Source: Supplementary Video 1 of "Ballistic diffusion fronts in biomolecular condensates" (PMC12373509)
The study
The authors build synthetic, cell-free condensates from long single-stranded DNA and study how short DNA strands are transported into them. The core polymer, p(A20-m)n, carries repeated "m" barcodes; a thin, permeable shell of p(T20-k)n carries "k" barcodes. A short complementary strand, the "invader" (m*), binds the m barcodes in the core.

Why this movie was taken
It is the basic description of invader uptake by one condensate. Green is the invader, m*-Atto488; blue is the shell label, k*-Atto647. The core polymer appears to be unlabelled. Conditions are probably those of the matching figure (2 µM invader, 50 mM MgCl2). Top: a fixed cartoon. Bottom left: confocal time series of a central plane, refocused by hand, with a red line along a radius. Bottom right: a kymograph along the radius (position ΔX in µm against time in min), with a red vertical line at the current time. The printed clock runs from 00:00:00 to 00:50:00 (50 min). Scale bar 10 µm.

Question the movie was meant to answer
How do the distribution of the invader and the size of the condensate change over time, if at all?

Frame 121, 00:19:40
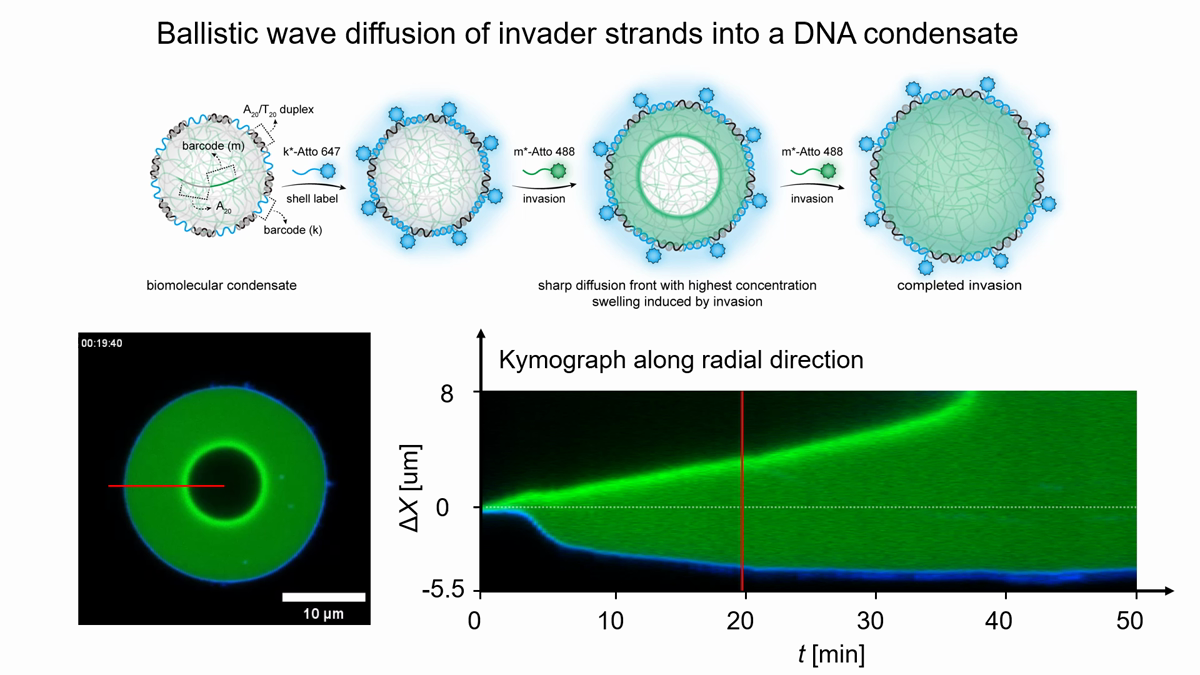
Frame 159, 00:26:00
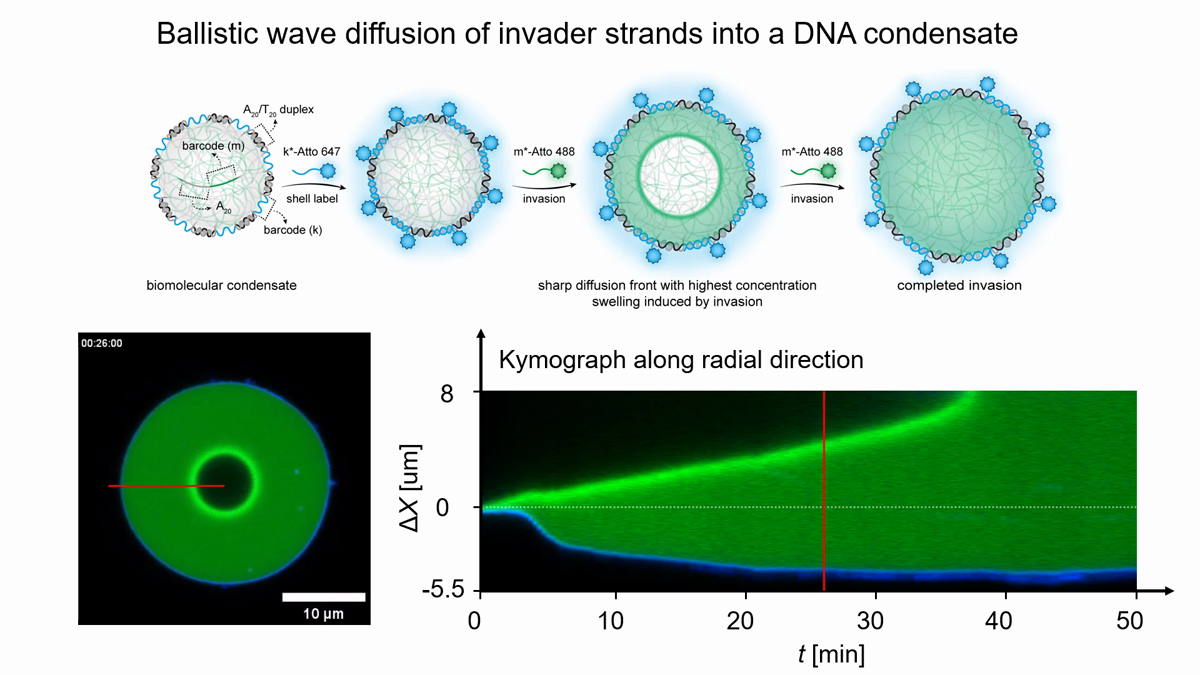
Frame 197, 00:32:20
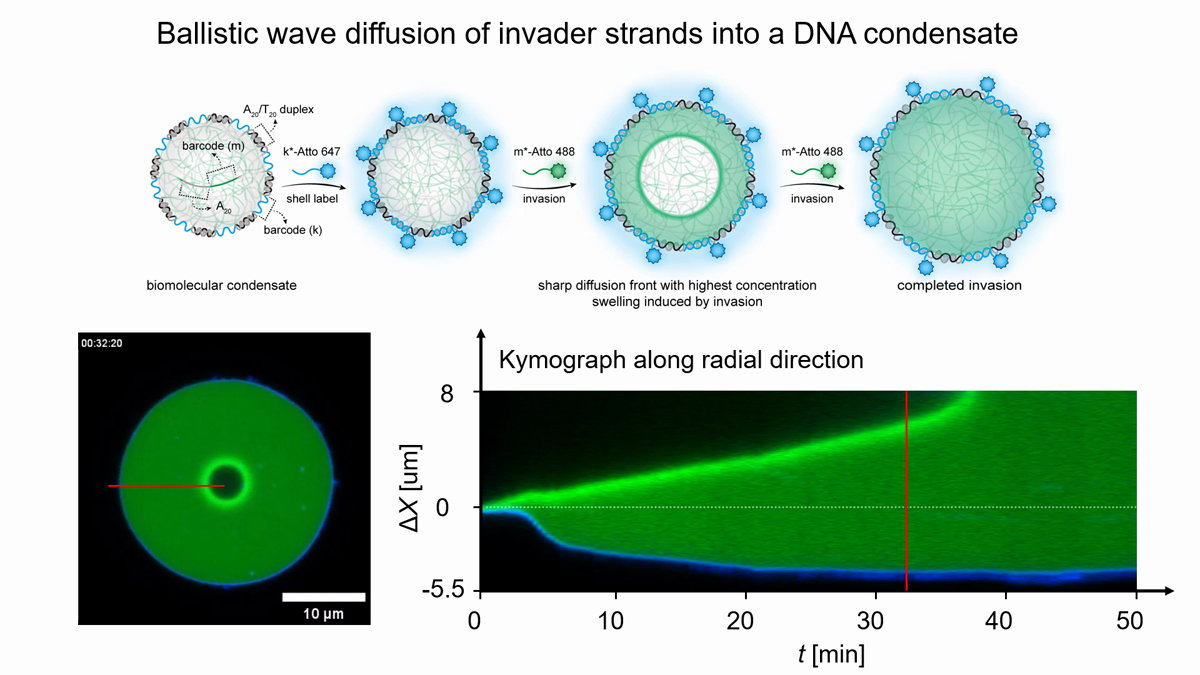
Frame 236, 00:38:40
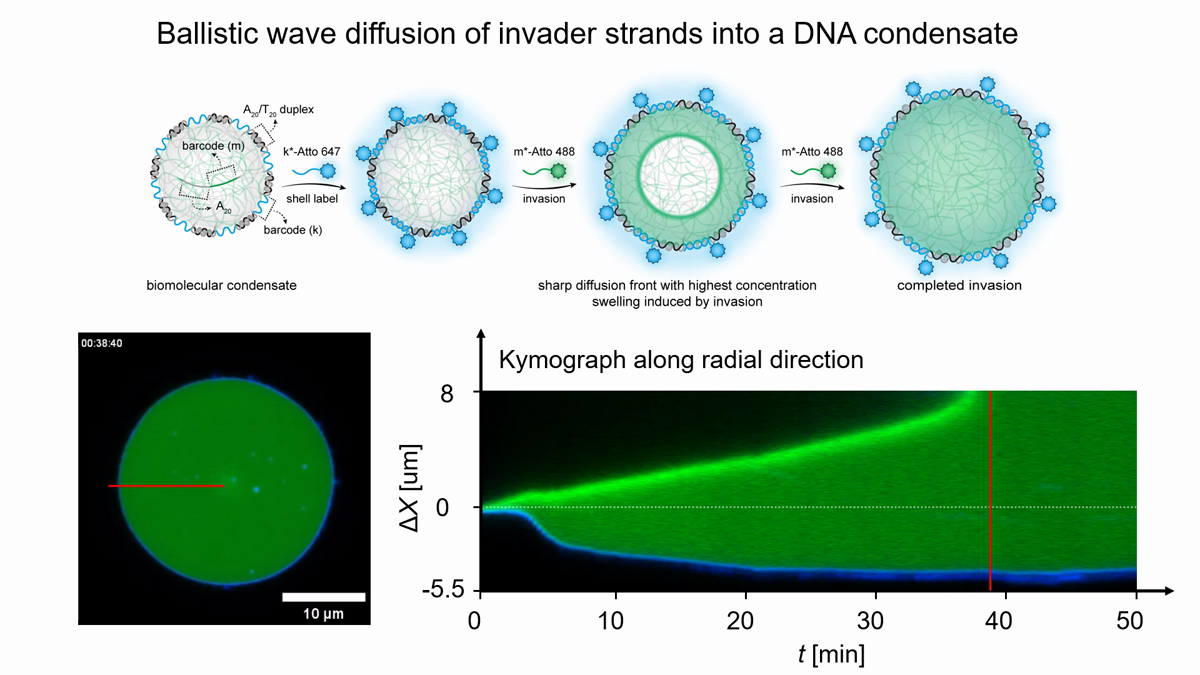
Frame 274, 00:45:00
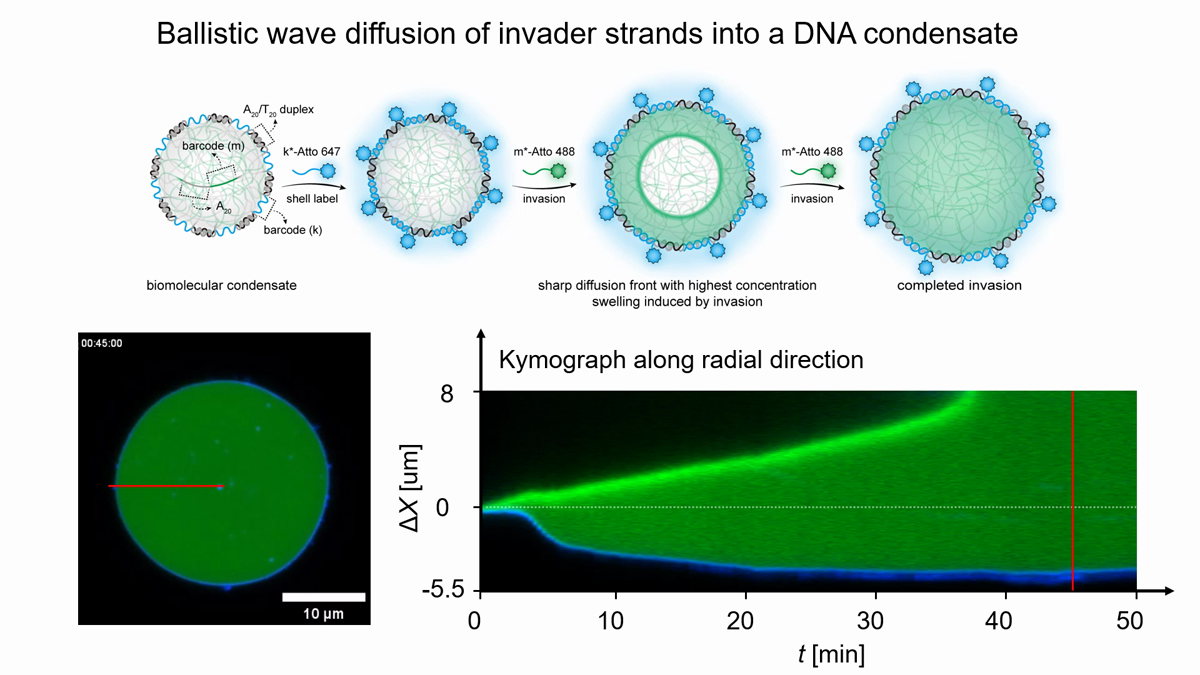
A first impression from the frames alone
Shell-label specks become visible only behind the invasion front. From the frames: specks are not evident in the dark core, where they should be easiest to see, yet they appear in the layer after the front passes. One bright speck emerges at the outer edge of the ring around 35–36 min. Inference: shell-polymer clusters may lie buried in the dense core, inaccessible to k* until invasion opens the network, so the specks would report newly gained permeability. They could also be clusters entering the plane by swelling or refocusing, or signal hidden by the display.

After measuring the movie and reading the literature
Buried shell-DNA specks light up around the front
Small dots of what is probably trapped shell DNA become visible inside a synthetic DNA droplet as the invading strand sweeps through, but the two that could be followed cleanly brightened just before the wave arrived, and a figure in the same paper shows such dots in a droplet core that is still dark, so invasion is not strictly needed to reveal them.

What counts against the reader comes first. Specks are not seen only behind the front. Of six interior specks tracked back, two had clean histories, and both (2 of 2) were already visible 1.1-1.4 µm inside the front peak. Light from above or below the small remnant cannot be excluded for these. More telling, the paper's Extended Data Fig. 5b shows a PNA-invaded droplet, with the same k* dose and magnesium, holding a few faint blue specks in its dark core at 0 min and about ten by eye at 10 min, although it stays arrested and barely swells. This meets the reader's own refutation criterion for one droplet with a different invader. Its core has a faint green haze by 10 min, so some PNA may have entered.

What stands: the specks are real and increase from none or one marginal detection up to frame 88 to 12-14 at the end. The core deeper than 1.4 µm inside the front peak held no speck in 91 of 91 time points, while artificial specks at a quarter of the final brightness were recovered in 486 of 636 trials. The brightest speck sits still in the core and rises from about 7 to 52 at the crossing and to 149 afterwards.

They are most probably pockets of shell polymer trapped as the droplet formed. They are missing in the one droplet made without it, which also differs in its core polymer, and a stained droplet shows them in the k* channel. Two other movies show specks in the layer, but only in green. Free k* is in the bath from the start. What the specks are is inferred; no covalently labelled shell was shown.

Invasion may speed their labelling. The paper reports diffusion of roughly 5 µm²/s before and 90 after, and its Extended Data Fig. 10 already calls the invader a 'gate opener' for another reaction in the interior. So the general idea is not new. Yet a strand at 5 µm²/s would cross the core in seconds (inference), so slow partition or binding must also matter, and refocusing at frames 244-285 alters counts. Slow uptake independent of invasion remains a serious rival.

The specks are printed in Figs 1b, ED 1d and ED 5b without comment. What is left as new is their timing in one movie. Verdict: specks confirmed, buried shell polymer likely, faster labelling at invasion possible, strict gating contradicted. The deciding test is the same droplet with k* and no invader, imaged as z-stacks for an hour.

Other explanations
1. Slow k* uptake independent of invasion (limited by partition or binding), with the front only coincident: about 20%. For: PNA core goes from a few faint specks at 0 min to about ten at 10 min; both clean specks precede the front; counts rise with time. Against: deep core empty in 91 of 91 time points here while specks appear beside the ring. No condensate with k* but no invader is shown.

2. Swelling or manual refocusing brings specks into the plane: about 10% as main cause. For: refocusing before each image; specks vanish and return at frames 244-285. Against: about 9 expected early in the core and 0 seen; the brightest speck stays in place in the core while brightening. Focus can still shape individual ramps.

3. Specks form anew when the polymer becomes mobile: about 5%. Against: present in the dark PNA core; a fixed position before passage.

4. Display, compression or optical hiding in the core: about 5%. For: compressed video with clipped black. Against: quarter-brightness injected specks recovered 486 of 636 (not a codec test); core label bright throughout in the second movie.

5. Out-of-focus invaded layer above or below explains the two 'in-core' specks: cannot be excluded for a remnant of 2-3 µm radius, though they are compact; the PNA panel, where the core is much larger, does not depend on it.

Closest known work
Nearest: PMC12373509 (the source, opened). Same: the specks are pictured, diffusion is reported slower before invasion, and ED 10 already calls the invader a gate opener for another reaction in the interior. Left as new: only the timing of k* labelling of interior specks relative to the front, in one movie. PMC9270428 (opened, passages): same core-shell preparation, shell formed by A20/T20 re-hybridisation on cooling, described as kinetically trapped; no buried specks in the passages read. PMC7912653 and PMC6318656 (not opened, abstracts only): strand-driven swelling of DNA gels; no access of a second probe in the openings shown.

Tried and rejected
Tracking every speck back to a birth radius: unusable for four of six interior specks because of the blue ripple at the front, and for edge hits on the shell. First layer counts included shell-edge hits and are not used. The red-line mask was first placed at the wrong row; core statistics were redone. Protrusion colour test failed because the scale bar was picked up. Green excess at the blue specks (up to 29) and weak red excess at specks in the in-chain movie (4-11 against sd 1.7) could mean co-localised core polymer or colour encoding; undecided. Codec masking was not tested.

